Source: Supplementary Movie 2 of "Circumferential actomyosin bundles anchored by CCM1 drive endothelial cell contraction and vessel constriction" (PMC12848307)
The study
The authors use living zebrafish embryos to ask how endothelial cells, the cells that form the vessel wall, set vessel size during development. They study the intersegmental vessels of the trunk from 2 to 4 days post fertilisation (dpf).

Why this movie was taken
It is part of the basic description of cell behaviour in arterial intersegmental vessels (aISVs), here at 3-4 dpf; no treatment is mentioned. The reporter is EGFP-UCHD, which labels actin in endothelial cells, both at cell-cell junctions (outlining the cells) and in the cortex. It is shown in inverted grey, so darker means more signal. The two panels appear to be the front (left) and back (right) sides of the same vessel, as in the related figure; they are not labelled in the frames. An aISV joins the dorsal aorta to the dorsal longitudinal anastomotic vessel (DLAV). Confocal time-lapse, 32 frames, clock from 00h00m to 15h30m, so about 30 min apart. Scale bar 20 µm. A black arrow is present in the last frame; its meaning is not stated.

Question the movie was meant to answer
What do the endothelial cells of an aISV do over this period, judged from their actin-marked outlines?

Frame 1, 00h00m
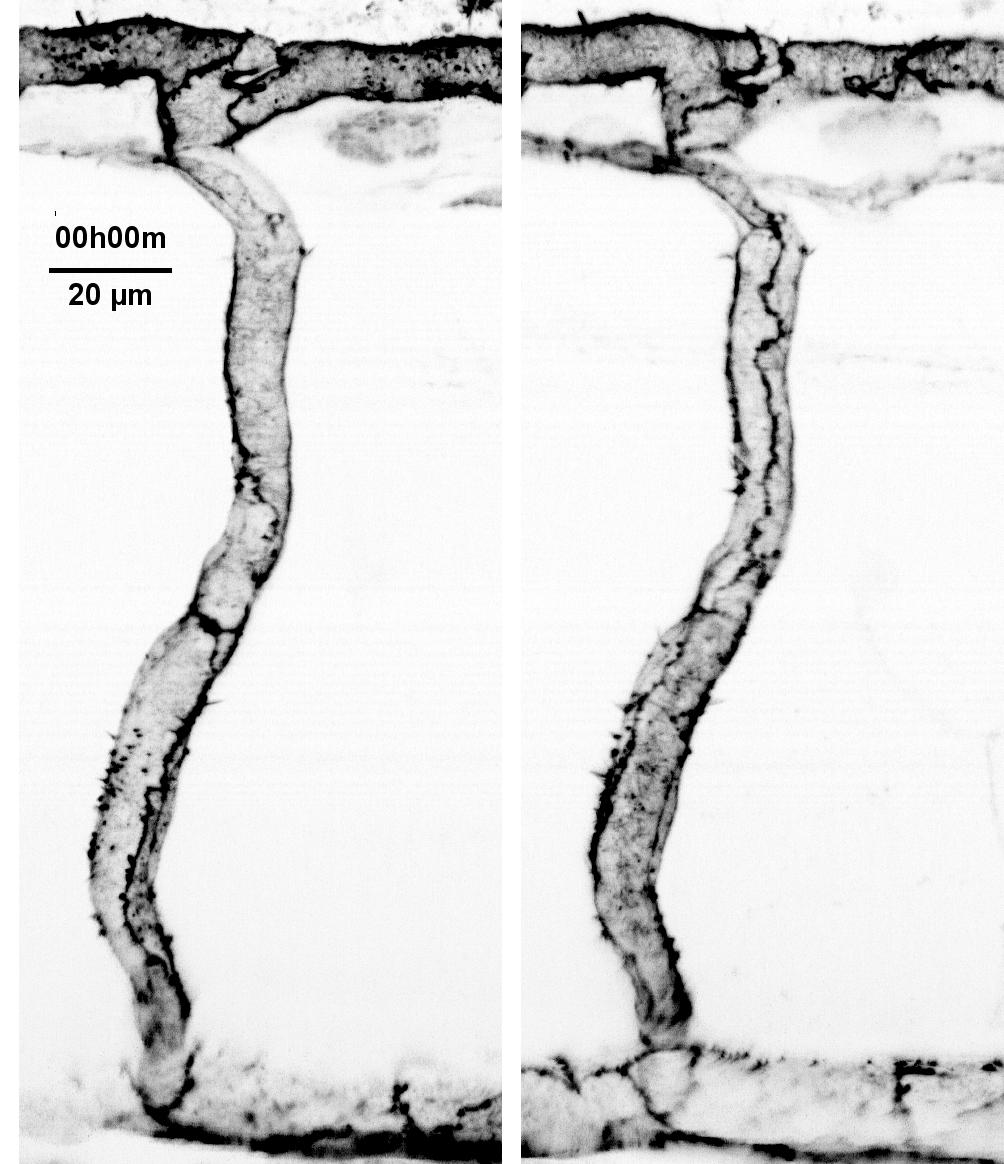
The arterial intersegmental vessel is a small endothelial tube carrying blood from the dorsal aorta, at its ventral end, up to the DLAV. Its wall is a single layer of thin endothelial cells, held together by adherens and tight junctions coupled to actin, with a contractile cortex beneath the membrane. From other work, these vessels form by sprouting and then lumenise, and their cells can still rearrange, elongate, migrate or divide under flow. Vessel diameter should therefore depend on how many cells share each cross-section, and on their size and shape. The movie asks which of these the cells do.

At the start, the vessel is already a continuous tube, about 10–11 µm wide in the dorsal half and 12–13 µm ventrally, joined to both partners and narrower close to the DLAV. UCHD-marked junctions run lengthwise along much of it, wavy on the back face of the dorsal half, so the cells lie elongated along the vessel axis; a transverse junction near mid-height marks where cells meet end to end. Ventrally, a cell with stronger cortical signal borders a paler one, which may reflect reporter level as much as actin. Short actin-rich spikes stud the outer surface, especially ventrally, suggesting the wall is still active rather than fully quiescent. Flow itself is not visible.

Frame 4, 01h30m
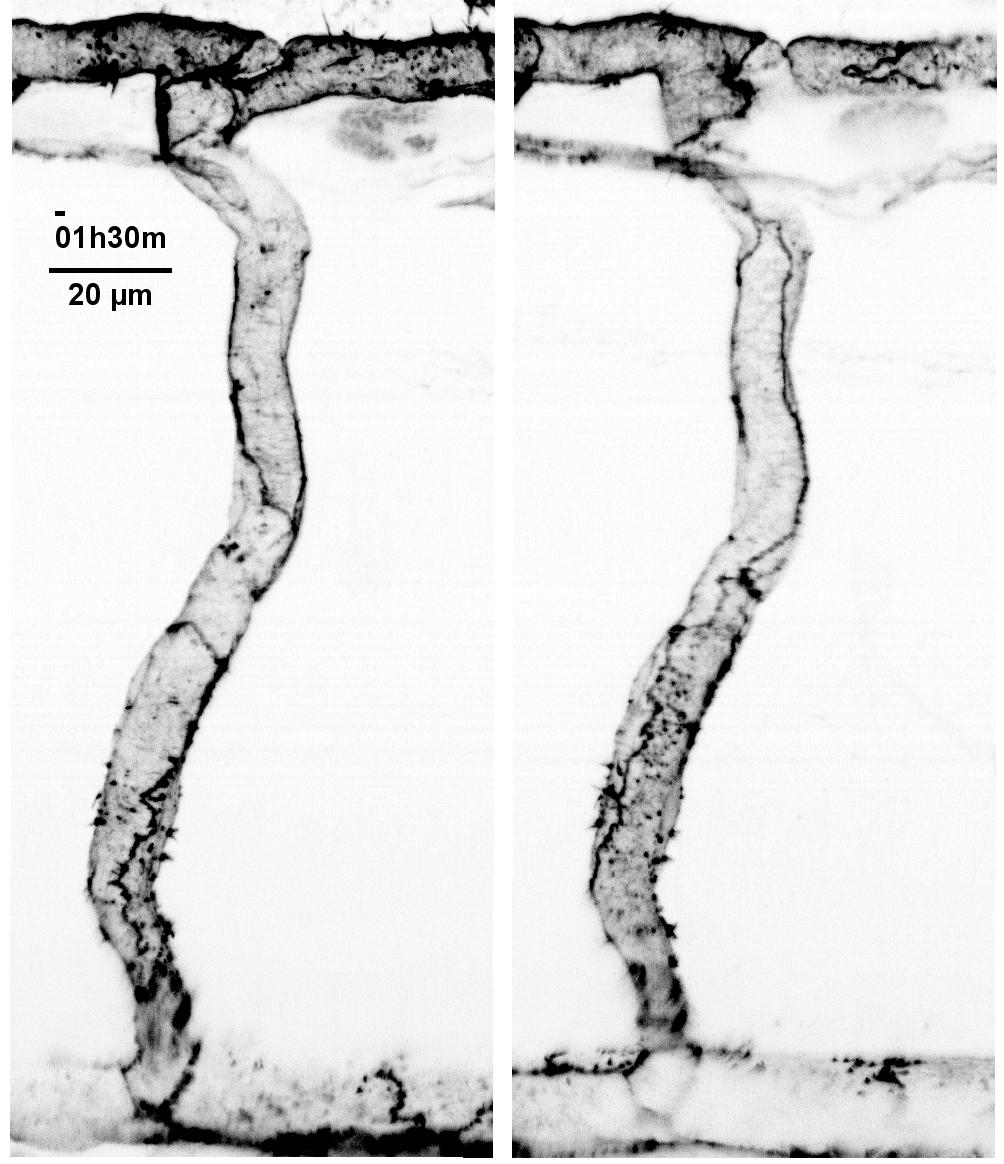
The endothelial cells slide and reshape around the tube while the vessel stays intact and about equally wide. In the dorsal half, the wavy lengthwise junction on the back face moves toward one side of the vessel within about an hour, then lies along its edge, thinner and straighter. The cell on that face therefore covers more of the circumference at its neighbour's expense. The opposite junction does not make a matching shift, so simple rotation of the tube explains this poorly. Loss of the waviness probably reflects junctional actin remodelling, with tension rising along the contact, although tension is not measured here.

The transverse junction near mid-height persists but becomes finer and angled. Ventrally, the lengthwise junction stays jagged and spiky, and the more strongly labelled cell gains a little of the front face while yielding some of the back, by cell sliding or slight twisting. No division is visible, so neighbours can redistribute wall area without obviously changing calibre.

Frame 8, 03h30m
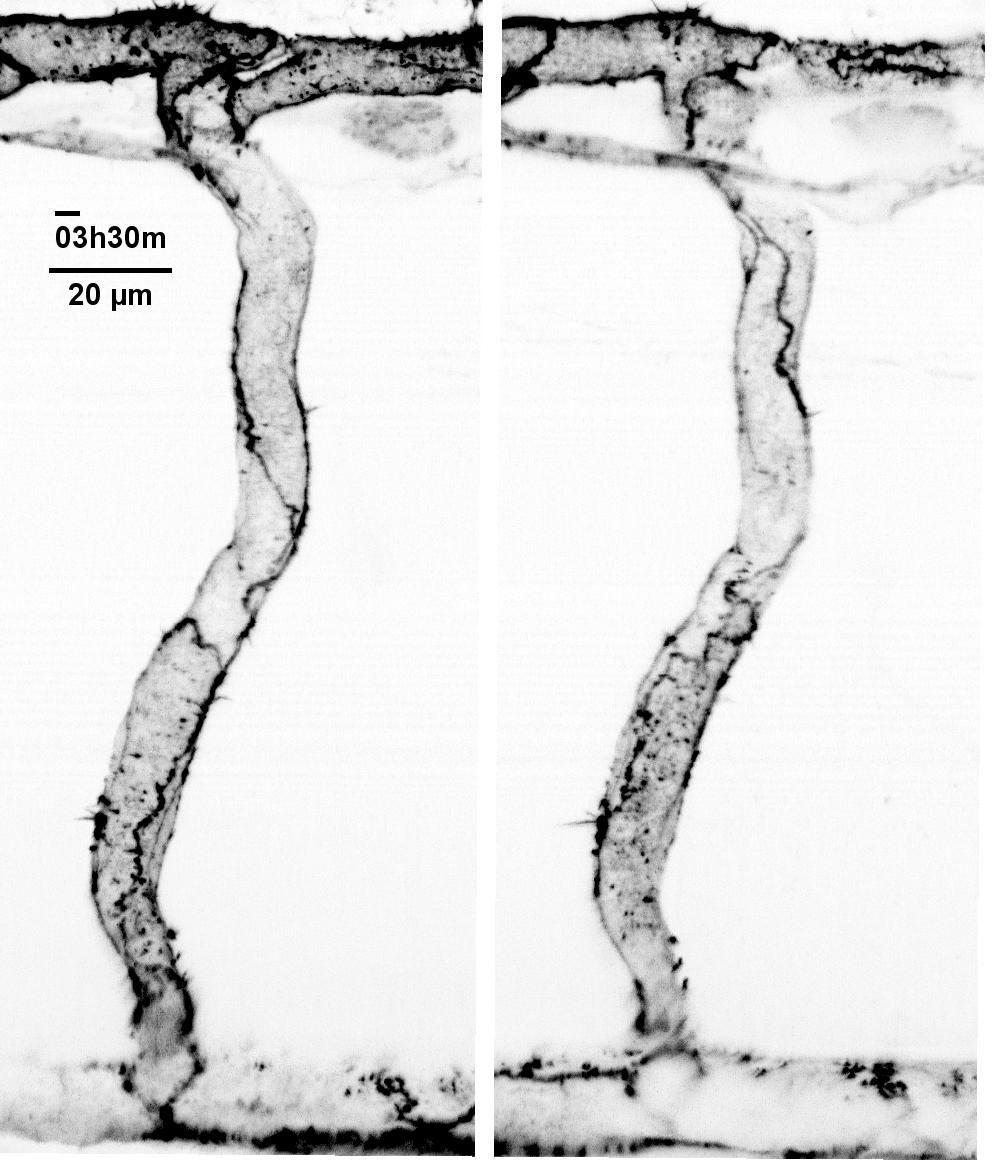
The endothelial cells keep shifting their shared borders, but part of that movement reverses. In the dorsal half, the back-face junction that had straightened along the vessel edge stays there until about 3h00m, then returns onto the back face, thick and wavy again, within about half an hour. The earlier gain of territory was therefore a fluctuation rather than lasting, and the straightening need not mean sustained tension. The ventral lengthwise junction likewise swings inward on the back face and then out again.

Near mid-height, the strongly labelled ventral cell more steadily pushes a jagged lobe dorsally along one side, into its paler neighbour's area. This probably reflects junction-anchored protrusions pulling the cell forward, as described in other zebrafish vessels, including perfused ones (PMC6119192). At the DLAV connection, the border that already crossed the back face between a strongly labelled and a paler cell becomes patchy at 3h00m and stands upright by 3h30m, so cells are exchanging wall area there too. I see no division or clear calibre change.

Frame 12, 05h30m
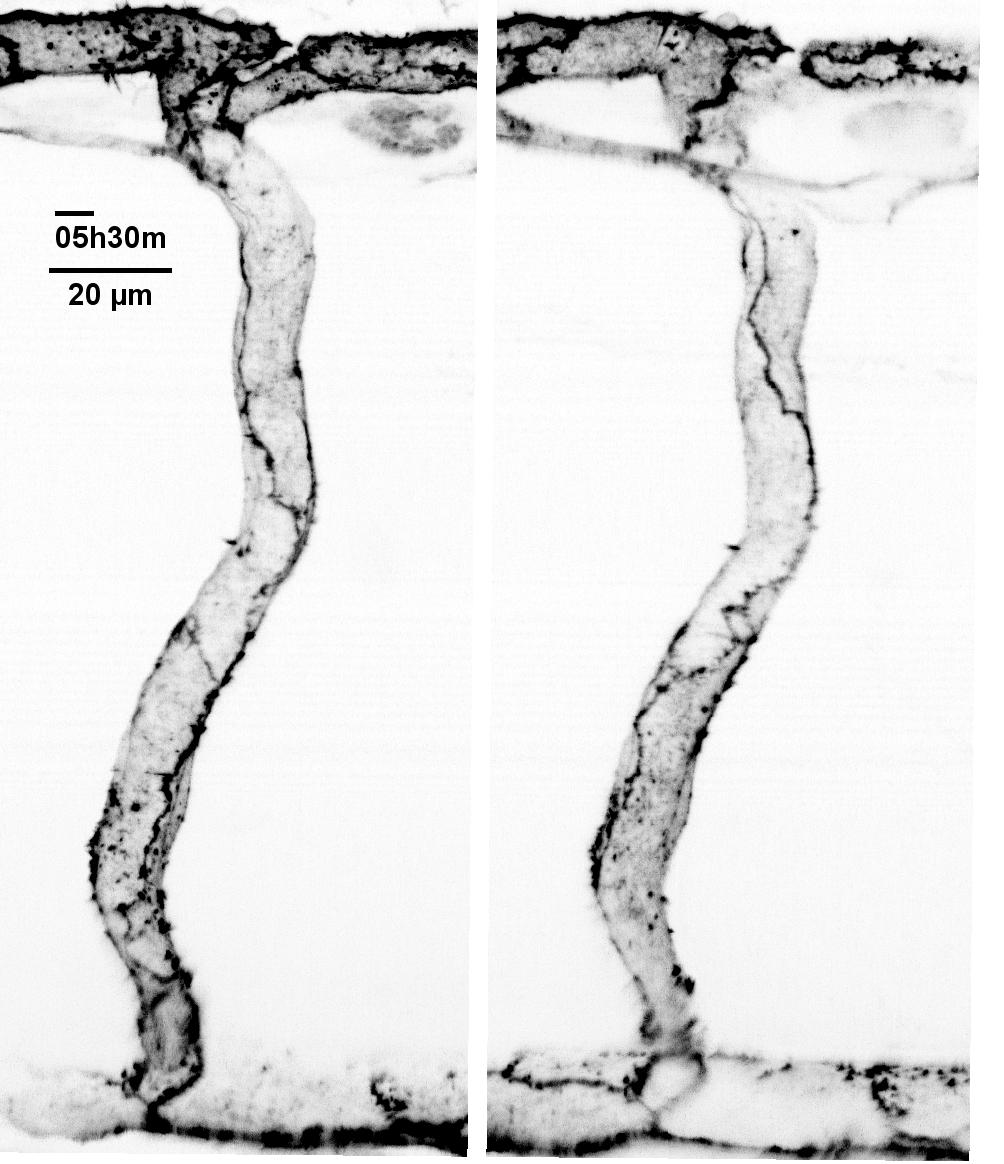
The endothelial cells keep trading wall area while the tube holds its calibre, about 11 µm wide in the dorsal half. The back-face junction there, after returning from the vessel edge, continues in the same direction: by 5h30m its upper part crosses toward the opposite side, leaving an oblique border. The swing has thus gone beyond simple recovery, probably through local junction remodelling and sliding between the two cells.

At the DLAV connection, a strongly labelled cell spreads ventrally over the back face, mostly between 4h30m and 5h00m, and stays there, suggesting real advance along the wall, though a small focus change could exaggerate it.

Near mid-height, the ventral cell's lobe stops gaining ground and its ragged front settles into a simpler oblique border, so my earlier suggestion of steady forward movement now looks too strong. Below it, the back-face lengthwise junction also becomes more continuous, consistent with protrusive contacts consolidating. No division is visible.

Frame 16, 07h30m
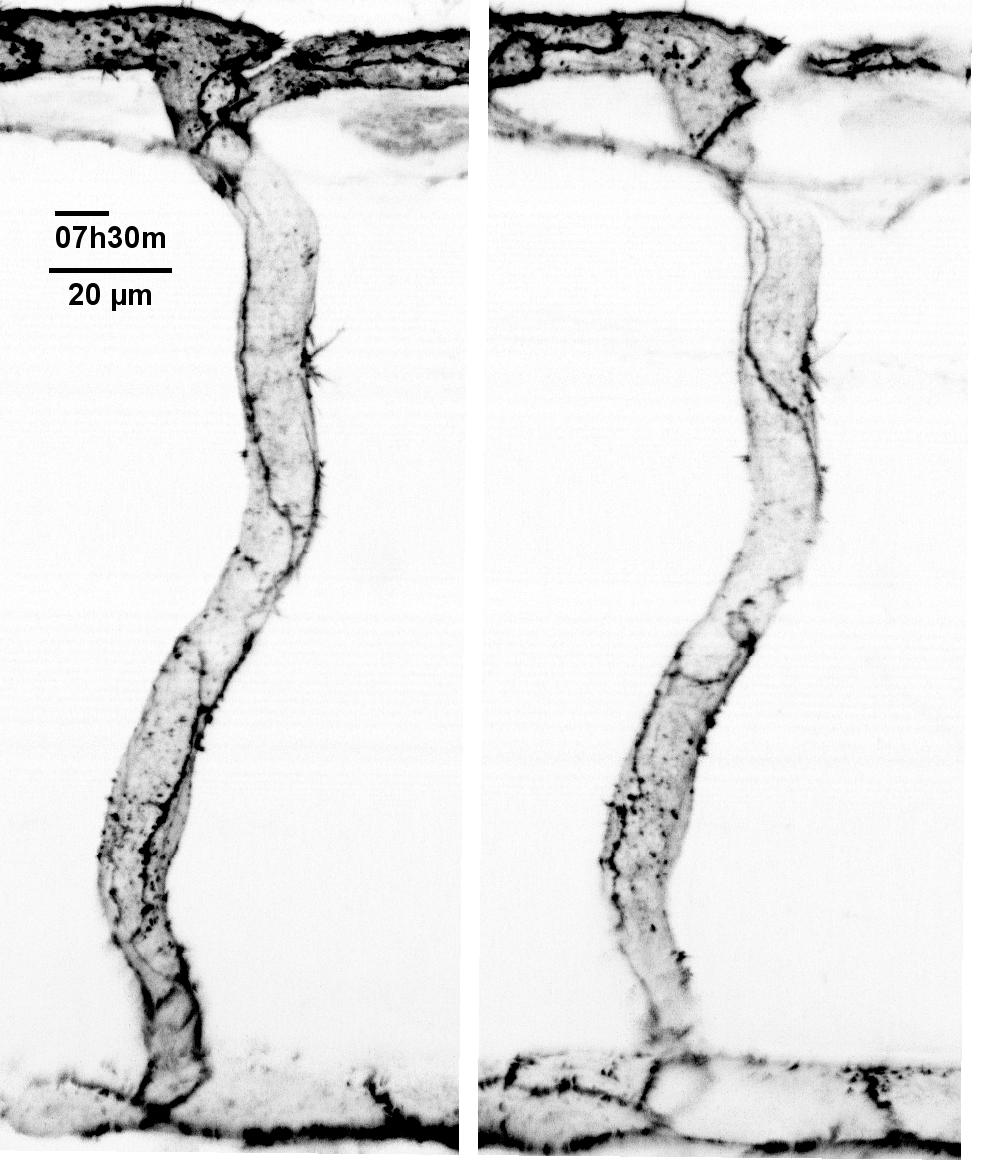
The endothelial cells now smooth several of their shared borders, though not permanently. In the dorsal half, the front-face junction loses its jagged step by 6h00m, steps again at 6h30m, and is a long oblique line by 7h00m. The wavy back-face border straightens by 6h30m, waves again at 7h00m and ends as a smoother diagonal. Junctional actomyosin probably shortens these contacts once protrusive sliding subsides, but the relapses show they remain labile. The dorsal tube is now perhaps 1–2 µm wider than at the start, a modest change.

At mid-height, the ventral cell's ragged front on the back face resolves into a clean, curved transverse border. On the front face, the border moves ventrally instead: its lower end slides about 4 µm along one side and its crest about 3 µm, so the paler dorsal neighbour gains wall there. Just dorsal to the back-face border, a UCHD-marked ring closes by 6h00m at about 6 µm across and shrinks to about 4 µm. It may enclose a small patch of one cell's wall left behind as contacts rearranged, although an actin ring within one cell is also possible.

From 7h00m, filopodia-like spikes emerge from the dorsal wall near the oblique junction and lengthen by 7h30m, a local protrusive burst without visible sprouting. No division is visible.

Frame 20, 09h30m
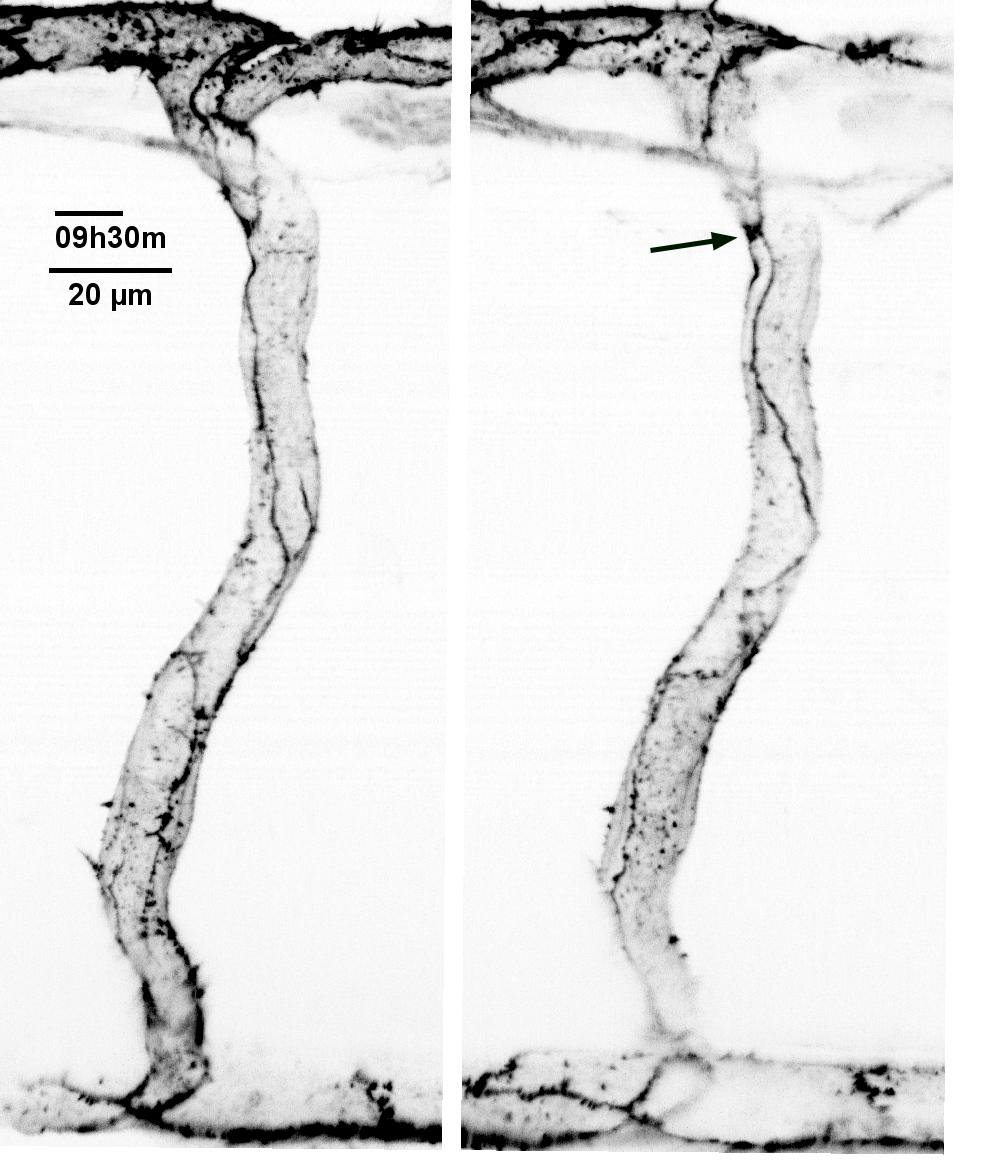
A strongly labelled endothelial process now advances from the DLAV side into the dorsal end of the artery. On the back face, two lengthwise junctions flank a narrow strip of wall and converge into a point; on the front face, a more strongly labelled wedge reaching down from the DLAV ends at the same level. This shared tip moves ventrally about 3 µm between 7h30m and 8h00m and another 3 µm by 9h30m, gathering UCHD signal as it goes, while the junctions below it stay distinct. The authors' arrow marks it from 8h30m. A DLAV-side cell is therefore probably extending along the wall, wedging against the tapered end of the strip below. That lower cell may also be drawing back, since a shared boundary cannot show which cell does the pulling, and I cannot see either one detach.

Below, the oblique back-face border lengthens and straightens toward the bend. The filopodia-like spikes are longest around 8h00m and then shorten, and the mid-height ring, only 3.5–4 µm wide at 8h00m, breaks into scattered actin patches by 9h30m. Fine transverse UCHD lines also appear across the front wall of the dorsal half; they could be circumferential cortical actin or faint contacts. Calibre barely changes, and no division is visible.

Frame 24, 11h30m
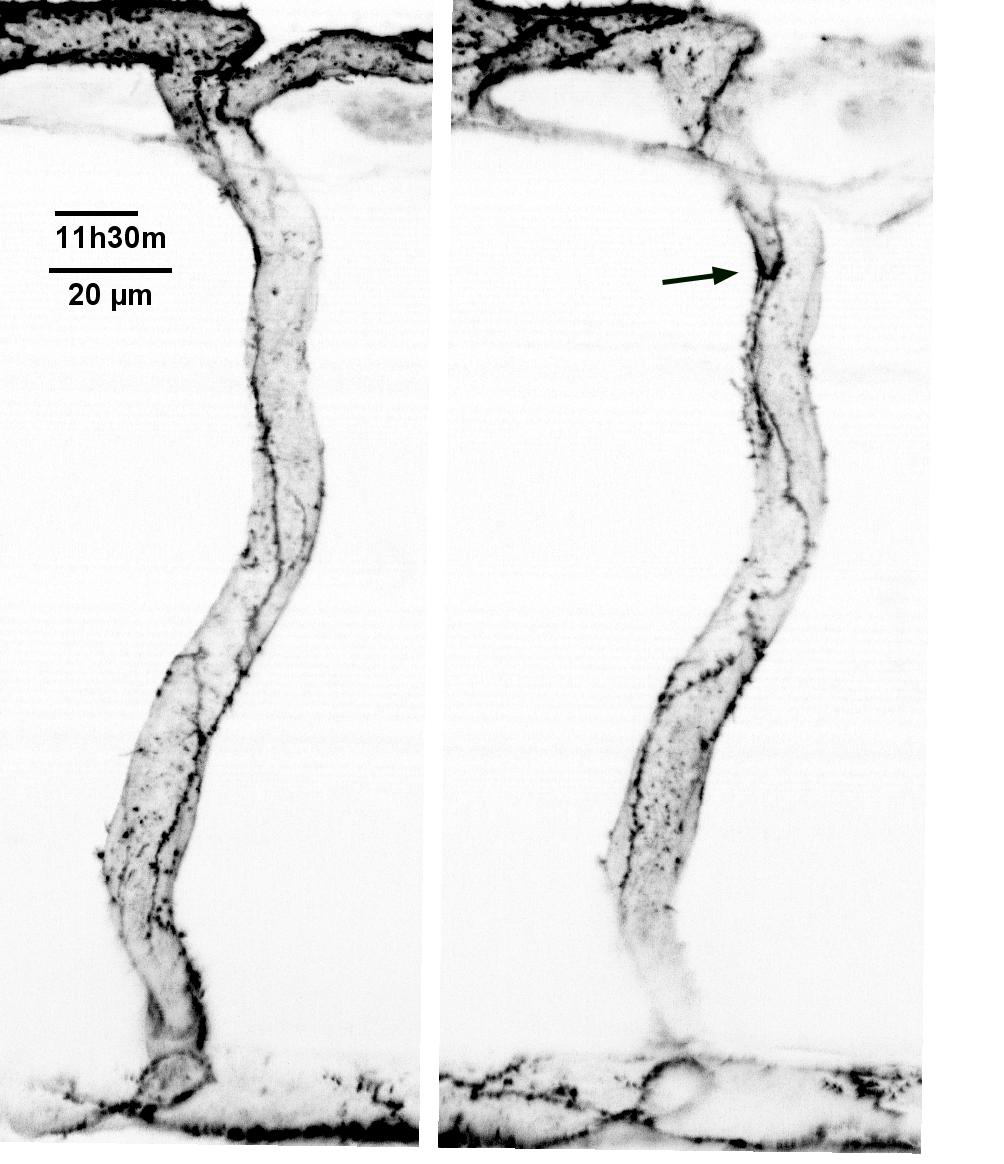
The boundary between the DLAV-side process and the strip below it keeps travelling ventrally, which in this artery means upstream, against the expected flow. From 9h30m to 11h30m the marked tip moves about 6–7 µm, and its compact apex opens into a broader, actin-rich cup with more strongly labelled wall dorsal to it. A cell from the DLAV side is thus probably taking over that wall while the lower cell's narrow end gives way, either pushed or withdrawing. The two junctions below draw closer but stay distinct by 11h00m and nearly merge by 11h30m, so I cannot yet call this a detachment.

Nearby, the oblique border kinks and steps toward the bend, while spikes gather along the adjacent wall, indicating active local protrusion. In the DLAV, a tapered process shortens from 9h30m, most in the first half hour, and leaves a blunt end by 11h00m, though fading of this part from the back view may exaggerate it. At mid-height, the back-face ring re-forms faintly at 10h00m and is gone by 10h30m, and the transverse junction there persists with a serrated outline. On the front face, the border's lower end slides a further 3 µm ventrally. Calibre holds, without visible division.

